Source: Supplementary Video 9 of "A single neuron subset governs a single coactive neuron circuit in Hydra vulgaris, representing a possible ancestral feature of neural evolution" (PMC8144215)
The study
The authors make transgenic Hydra vulgaris (strain AEP) that express the calcium indicator GCaMP6s in neurons defined by the neuropeptide gene Hym-176 or one of its paralogs, and record neuronal activity and body length in living animals to learn what each neuron subset does.

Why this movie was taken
It shows the Hym-176D::GCaMP line, which labels neurons of the peduncle (the lower part of the polyp, near the foot). It is a higher-magnification version of the full length of Supplementary Video 4. No drug treatment is mentioned. The animal is held between two glass slides with a 0.1 mm spacer and viewed with a fluorescence dissection microscope. Single greyscale panel; GCaMP gets brighter when calcium rises in a neuron. Recorded at 30 ms per frame and played at real-time speed. No clock or scale bar is visible in the frames seen.

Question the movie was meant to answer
When are the individual labelled neurons active relative to one another, and is their activity related to any change in the animal's shape or length?

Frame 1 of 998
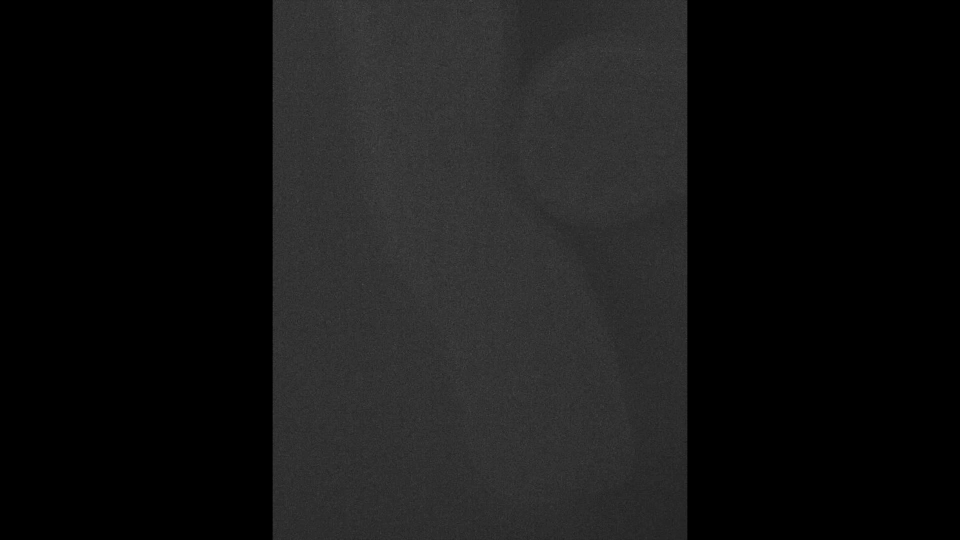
The peduncle is the stalk of a *Hydra* polyp, a tube of two epithelial layers that also serve as its muscle. Ectodermal cells carry lengthwise contractile fibres that shorten the body, and endodermal cells carry circular fibres that narrow and extend it. A diffuse nerve net without a brain runs among these cells. Earlier work in *Hydra* found several separate networks, each of whose neurons fire together, one of them tied to contraction bursts. Hym-176 itself was described as a peptide that makes ectodermal muscle contract, so neurons expressing its paralog Hym-176D could plausibly influence movement here, though expression alone does not show that. GCaMP6s in these neurons will test whether they fire together, singly or in sequence, and whether the stalk shortens when they do.

At this moment the labelled neurons appear quiet: no cell body or neurite rises above the faint tissue glow, even in the close-up. Resting GCaMP6s is dim, so this fits low calcium and does not mean that neurons are absent. The stalk's faint outline runs down to a blunt end, the foot, and looks fairly extended. The rounded lobe beside it is a bud: in the low-magnification view of this recording it sits at the top of the stalk and carries a ring of short tentacles. One frame cannot show whether the muscle is active.

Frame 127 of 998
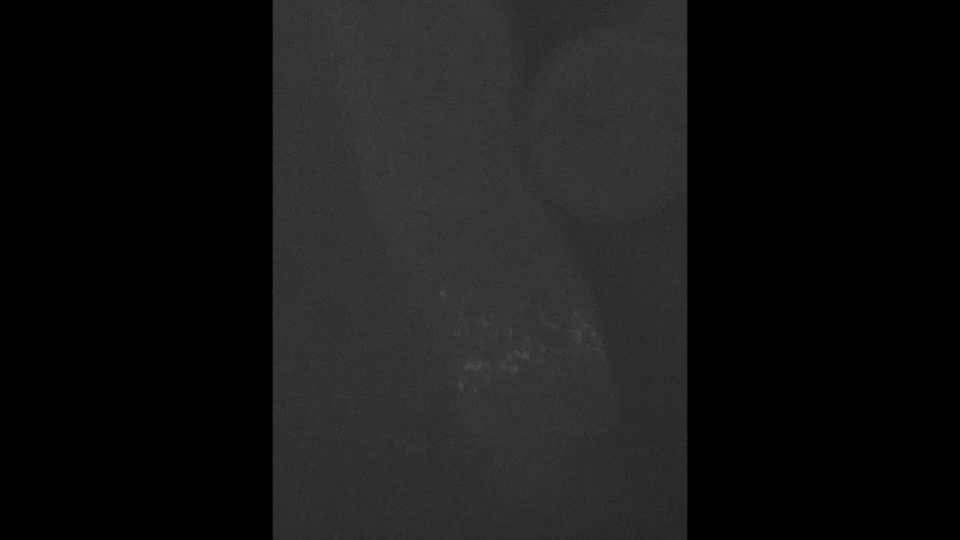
The Hym-176D neurons have switched from quiet to active as a group, and the peduncle is shortening. No neuron stands out until about 2.1 s; then cells across the stalk just above the foot, and an isolated neuron above them, rise within about 0.1 s of each other. That tight onset suggests a coupled network. In other work, peduncle neurons were joined by innexin-2 gap junctions and proposed as a pacemaker for body contraction (PMC3882753). The glow keeps climbing for nearly 1 s and stays bright through 3.8 s, so this could be several spikes or one slowly fading transient.

At the first glow the foot outline has not moved. Shortening follows within a few tenths of a second, and the lower neurons move closer to the isolated one, so the tissue is truly compressing, probably through ectodermal muscle. Calcium before movement argues against movement triggering the neurons, but a shared upstream signal remains possible.

The foot also begins to peel. Its rim draws in first on the side facing the bud, from about 2.6 s, leaving a faint narrow patch where the foot ended. This is probably adhesive still holding the centre of the basal disc, since *Hydra* is thought to detach from the rim inward (PMC9589958), though fluid squeezed from the foot could look similar.

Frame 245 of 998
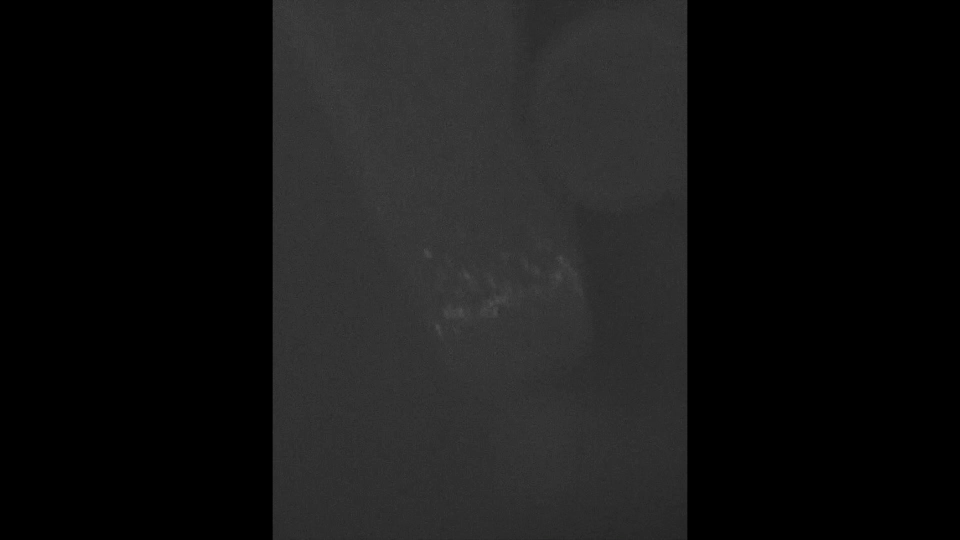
The Hym-176D neurons fire together a second time, and this contraction pulls the foot free. From 3.8 to about 6.8 s the whole group fades while the stalk barely moves, so the dimming reports falling calcium rather than neurons leaving focus. This slow shared decay, with no visible rebound, favors one brief discharge over sustained firing. The stalk does not re-extend as the signal fades, perhaps because muscle tension or slow passive recoil outlasts the neuronal calcium, or because the foot is still held only at its centre.

Near 6.8 s the same cells, including the isolated upper neuron, brighten again, and about 0.1 s later the stalk starts moving fast toward the body. Calcium again comes first. The lower neurons lie closer to the isolated one, so the peduncle itself shortens, but that neuron also moves upward, showing that tissue above it is being drawn up too.

By about 7.3 s the foot has separated from the faint patch at its old resting place, and the patch stays behind. This fits adhesive left as a footprint when muscle contraction detaches the basal disc, as described in *Hydra* (PMC9589958), though the movie does not identify the material. Release from the glass probably helps explain why this step is much faster than the first.

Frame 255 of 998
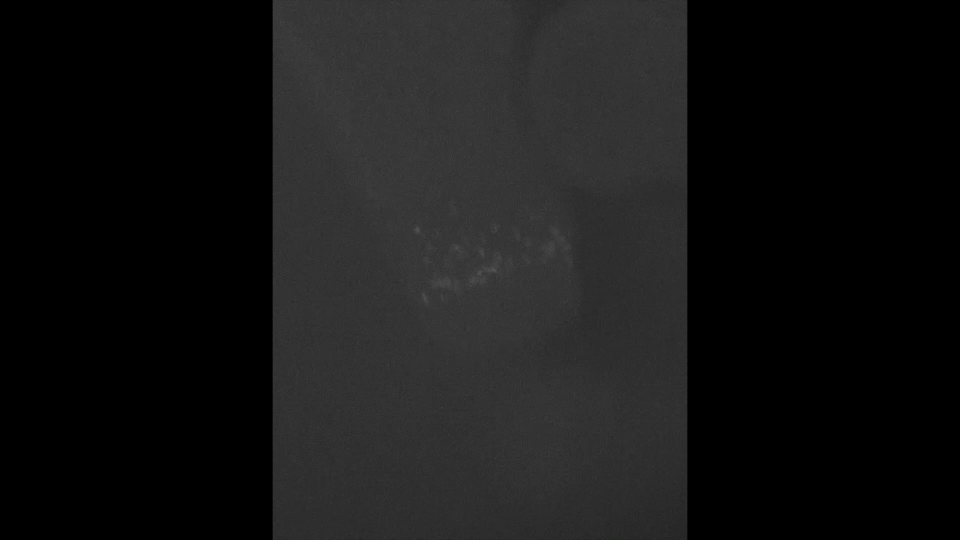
The second contraction is still in progress: the peduncle keeps moving toward the body while the Hym-176D neurons stay bright. Over about 0.3 s their glow neither clearly rises nor fades, so this looks like muscle still shortening from the same discharge, with no separate third one visible. Movement continues throughout, perhaps slowing slightly toward the end.

Most of this motion comes from tissue above the labelled cells. The isolated upper neuron travels almost as far as the lowest neurons, and the neighbouring lobe rises too, supporting its being part of this animal. The lower neurons still gain on the upper one, and the group spreads slightly sideways, as expected if lengthwise ectodermal muscle shortens and widens the tube. Because shortening extends above these neurons, other neurons or electrically coupled epithelium probably carry it there. Hym-176D cells may be one part of that wider contraction system, or follow it. A few faint cells above the group may be weakly active or newly in focus.

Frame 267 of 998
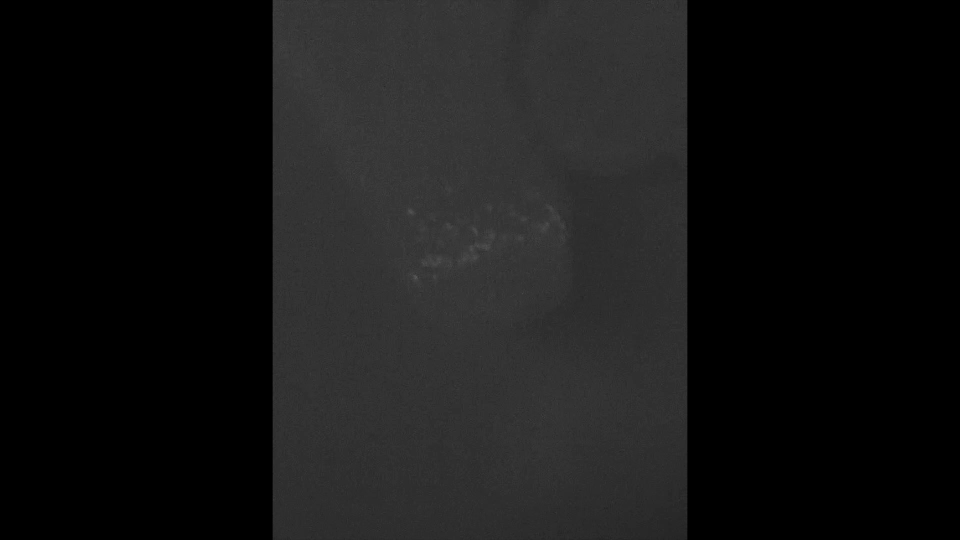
The second contraction is winding down, and the Hym-176D neurons are now mostly being carried along. Over about 0.4 s the foot end and labelled cells keep moving toward the body, but more slowly in the second half. The isolated upper neuron travels about four fifths as far as the row below it, so this part of the peduncle is still compressing a little, while most of the motion comes from tissue above it. The neighbouring lobe rises too, again consistent with a pull from higher in the column. Ectodermal muscle there probably stays active, or the viscous, pressed tissue is still settling.

The same neurons remain visible together, with at most a slight dimming and no shared rise, so there is no sign of a third discharge. Slow GCaMP6s decay can explain the lingering glow without continued spiking. Movement without a fresh calcium rise fits a brief neuronal trigger followed by a longer muscle response, though it does not show that these cells were the trigger.

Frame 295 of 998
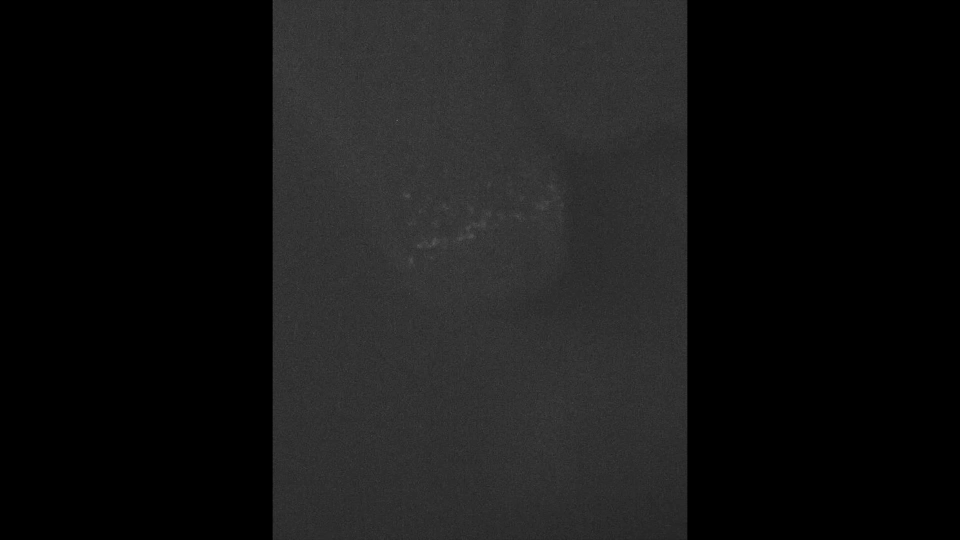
The second contraction is fading into a slow drift, with no new discharge from the Hym-176D neurons. Over about 0.8 s the labelled cells still move toward the body, but most quickly in the first 0.3 s and only slightly afterward, as expected if muscle force is waning and the pressed tissue is settling. The row gains only a little on the isolated upper neuron, so the peduncle between them has almost stopped compressing and is mainly being pulled by tissue above.

That pull is slightly uneven: neurons on the side nearest the neighbouring lobe rise farther than those on the opposite side, and the lobe rises too. The stalk therefore tilts a little, perhaps because muscle shortens more on that side or the glass holds the tissue unevenly.

The same cells remain visible and dim together modestly by the end. This fits calcium beginning to fall after one shared discharge, with the shortened posture outlasting it.

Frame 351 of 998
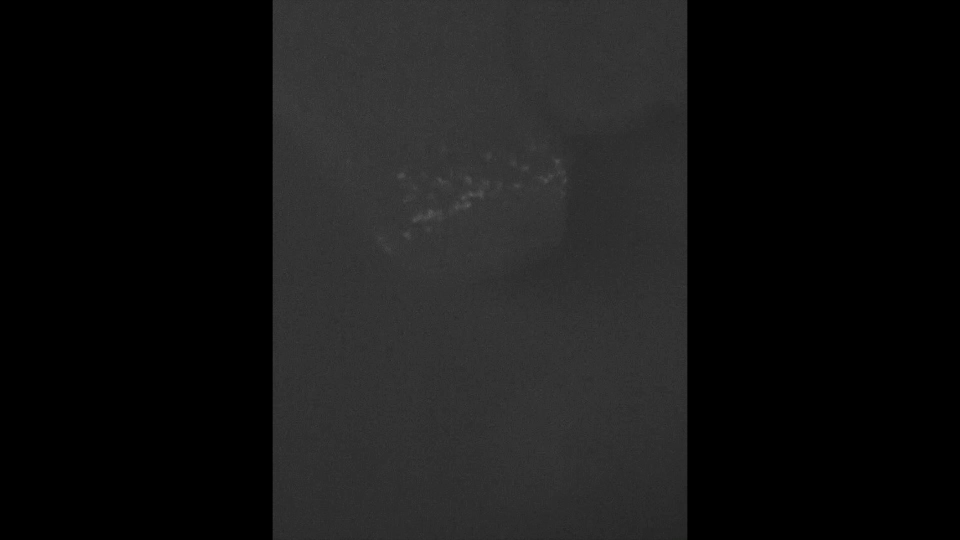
The Hym-176D neurons fire together a third time and drive home the order seen at the first discharge: calcium first, most of the shortening after. Until about 9.7 s the group keeps dimming while the stalk barely creeps. By about 10.0 s the same cells, including the isolated upper neuron, have brightened together with little displacement; the larger movement toward the body follows through 10.5 s. The neurons are therefore unlikely to be responding to the contraction, though a shared upstream driver remains possible.

The lowest neurons travel farther than the upper one, so the peduncle itself compresses again, while the upper neuron's rise shows that tissue above it shortens too. Faint cells at the stalk's side and above the main group also brighten, probably as weaker members of the same network, although some may have moved into focus. The gap since the last discharge is nearer 2.5 to 3 s than the earlier 5 s, and the stalk has not re-extended, so successive contractions add up as in a contraction burst.

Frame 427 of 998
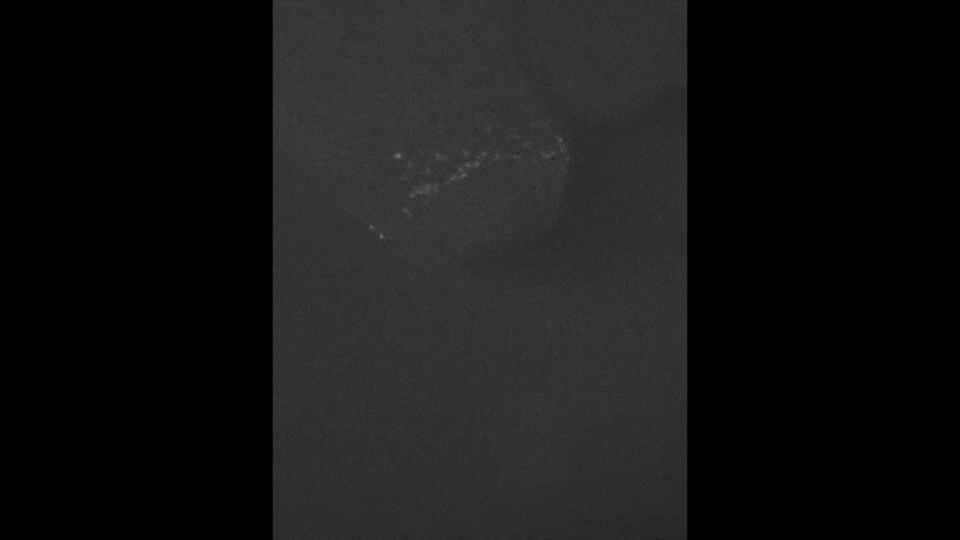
The third contraction plays out and a fourth shared discharge begins, so the Hym-176D network keeps pulsing without letting the stalk re-extend. The labelled cells are carried quickly toward the body until about 11.3 s, then only creep while their calcium signal fades. From about 12.3 s the main row, the isolated upper neuron, the side pair and the cells at the far edge brighten within about 0.1 s of each other. The tissue takes a new step only 0.1 to 0.2 s later, so calcium leads movement again.

The gap of about 2.5 s is slightly shorter than the last one, as expected from a repeating pacemaker that may be quickening; these cells could be part of it or follow it. The row gains on the upper neuron, so the peduncle itself still compresses. A pair of neurons at the stalk's side rises less and shifts outward, probably as the shortening tube widens; the pair's sharper glow could partly be focus.

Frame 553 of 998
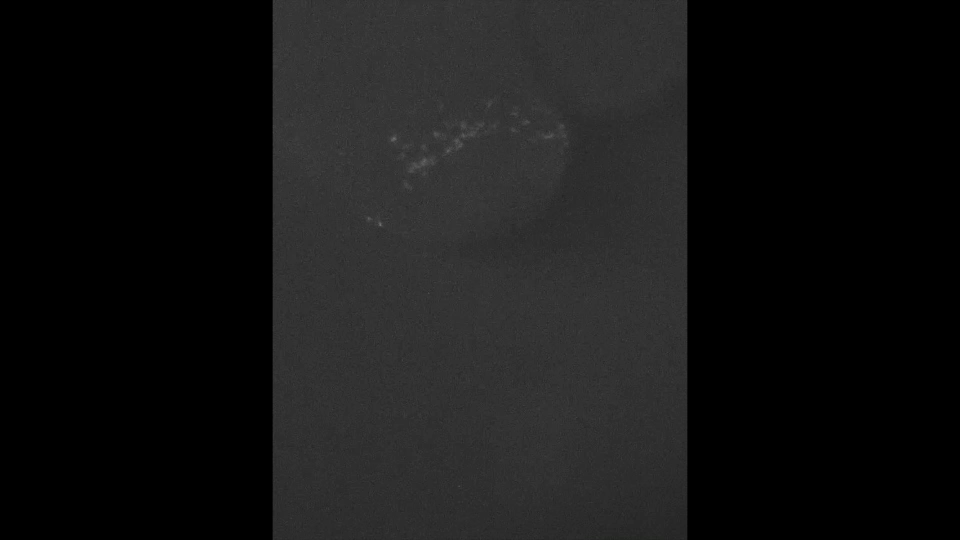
The Hym-176D network fires two more times, and the stalk shortens by smaller increments. After the fourth discharge the neurons are carried quickly toward the body, then slow and dim together until about 14.0 s. The fifth discharge starts there and the sixth near 15.9 s, each bright within about 0.5 s. The gap has narrowed to a little under 2 s, and GCaMP6s falls only partly between pulses, as expected when slow decay meets faster firing. Such quickening suggests a pacemaker accelerating within the burst.

The main row gains steadily on the isolated upper neuron, so the peduncle still compresses, but each later step is smaller than the one after the fourth discharge. Ectodermal muscle may be near its shortest length, or may relax too little between pulses. Before both discharges the row is nearly still, and it moves only about 0.1 to 0.2 s after calcium starts to rise, so the neurons again lead.

The side pair dims and brightens with the rest, so its earlier glow was probably calcium more than focus. It lags behind the row, perhaps because the compressed stalk is rounding or tilting.

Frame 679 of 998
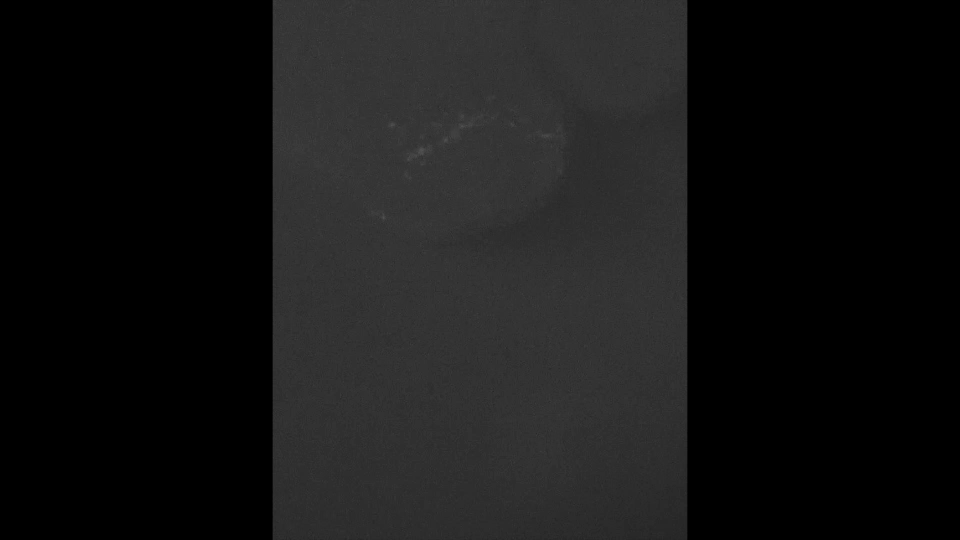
The Hym-176D network fires one more shared pulse, but each discharge now moves the stalk only a little. The sixth transient fades through about 17.9 s. By 18.5 s the main row, isolated upper neuron, far-edge cells and side pair all brighten together, then dim through 20.4 s with no clear further pulse. The gap of roughly 2 s matches the last one, so the pacemaker has stopped quickening, and the present quiet is at least as long.

At 18.5 s the row has moved little. Its small step toward the body follows over the next 1.2 s and then stalls, which again fits calcium first, movement after. The upper neuron drifts up more steadily and slightly farther than the row and side pair, so the row no longer gains on it. The labelled peduncle has probably reached its compression limit while tissue above still pulls, although tilting or slight local relaxation could also widen this spacing.

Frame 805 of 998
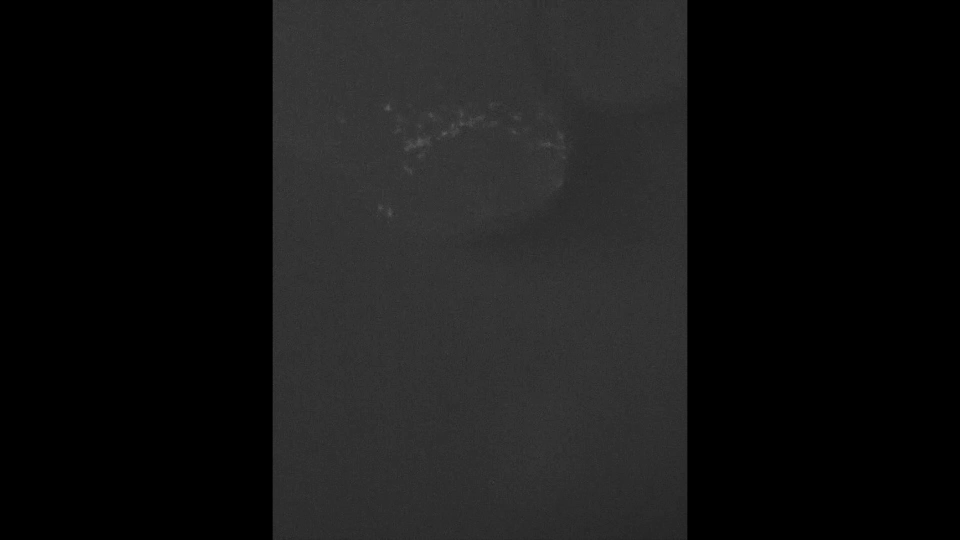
The Hym-176D network discharges twice more, but the rhythm is slowing and one side of the stalk has begun to re-extend even though firing continues. The main row, isolated upper neuron, side pair and cells at the edge facing the lobe brighten together from about 20.8 s, fade through 23.5 s, and brighten again from 23.9 s. The gaps have stretched from roughly 2 s to about 2.7 s and then 3 s, and the calcium falls further between pulses, as expected if a pacemaker is losing drive late in a burst.

A small step of the row follows the first of these discharges, again after the calcium rise; the second has only just begun, too recently to judge its step. Between pulses the cells and foot margin on the lobe-facing side slide away from the body while the upper neuron keeps drifting toward it, so the distance between them grows and the row bends into an arch. Muscle on that side is probably relaxing more in each longer gap than the next pulse can restore, although tilting or rounding of the stalk could add to the effect.

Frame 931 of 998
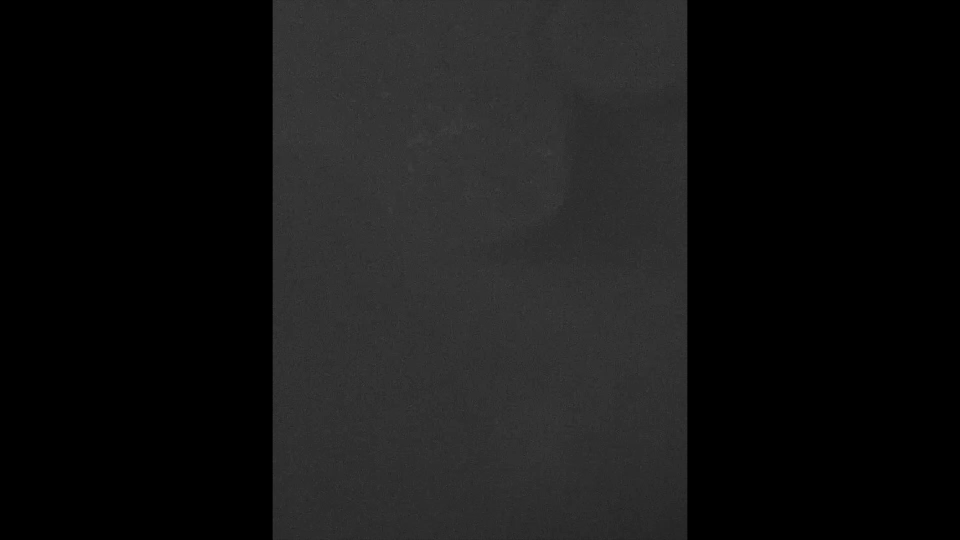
The burst appears to be ending: the Hym-176D neurons fade together and the stalk's lengthening continues with nothing to oppose it. After the ninth discharge, the row, side pair and upper neuron stay bright until about 24.8 s, then dim steadily to near the tissue background by 27.9 s without another pulse. About 4 s have passed since that discharge began, longer than the previous 3 s gap. The pacemaker has therefore slowed further or stopped, although the first gap of almost 5 s means a pause remains possible.

The ninth discharge was followed by one very small step of the row toward the body by about 24.8 s. As calcium then falls, the lobe-facing cells keep sliding away from the body and the foot margin moves farther still. Muscle there is probably relaxing without renewed drive, with elastic recoil stretching the tissue. Relaxation is uneven: the rest of the row and the side pair have only just begun to slip, while the upper neuron keeps drifting bodyward. The spacing between row and upper neuron is therefore growing, so the labelled peduncle is lengthening even while tissue above may still be pulling.

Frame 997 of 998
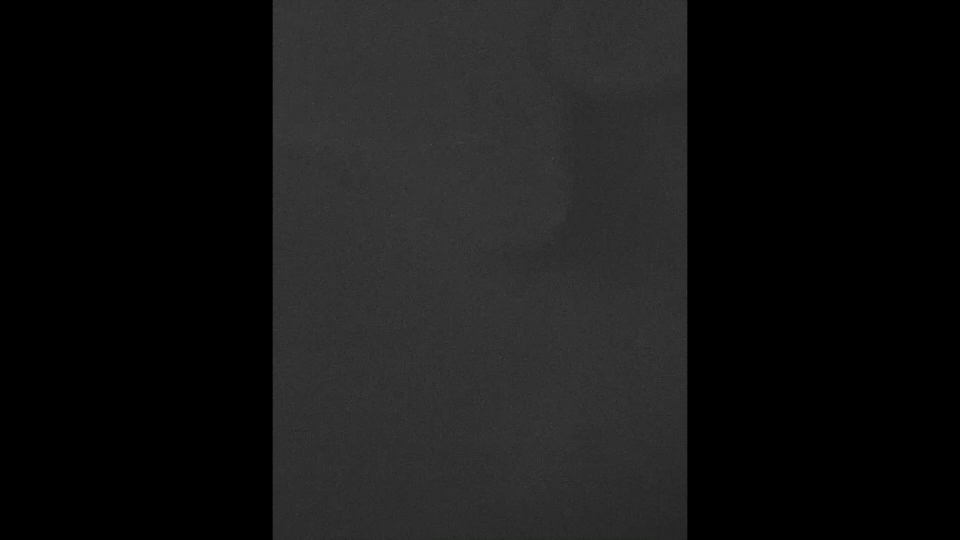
The Hym-176D neurons have fallen silent, and the peduncle keeps re-extending slowly. The remaining glow in the row, side pair and lobe-facing cells sinks almost into the tissue background by 29.9 s, with no shared rebound. About 6 s have now passed since the ninth discharge began, longer than even the first gap of almost 5 s, so the burst has probably ended.

As calcium stays low, the foot margin creeps farther from the body. The row now slides the same way at a steady pace, nearly matching the lobe-facing cells, so lengthening is no longer confined to that side. The upper neuron, still faintly visible for part of this time, has stopped drifting toward the body, so tissue above is probably no longer pulling. The movement is far slower than the earlier contraction steps, which suggests ectodermal muscle relaxing while the elastic mesoglea recoils, perhaps helped by endodermal circular muscle.

Across the movie, the neurons fired together nine times, and wherever the order could be resolved calcium rose just before a shortening step. Lengthening began on the lobe-facing side while the last, sparser pulses were still coming and spread once firing stopped. That links the neurons closely to contraction, but does not establish that they cause it.

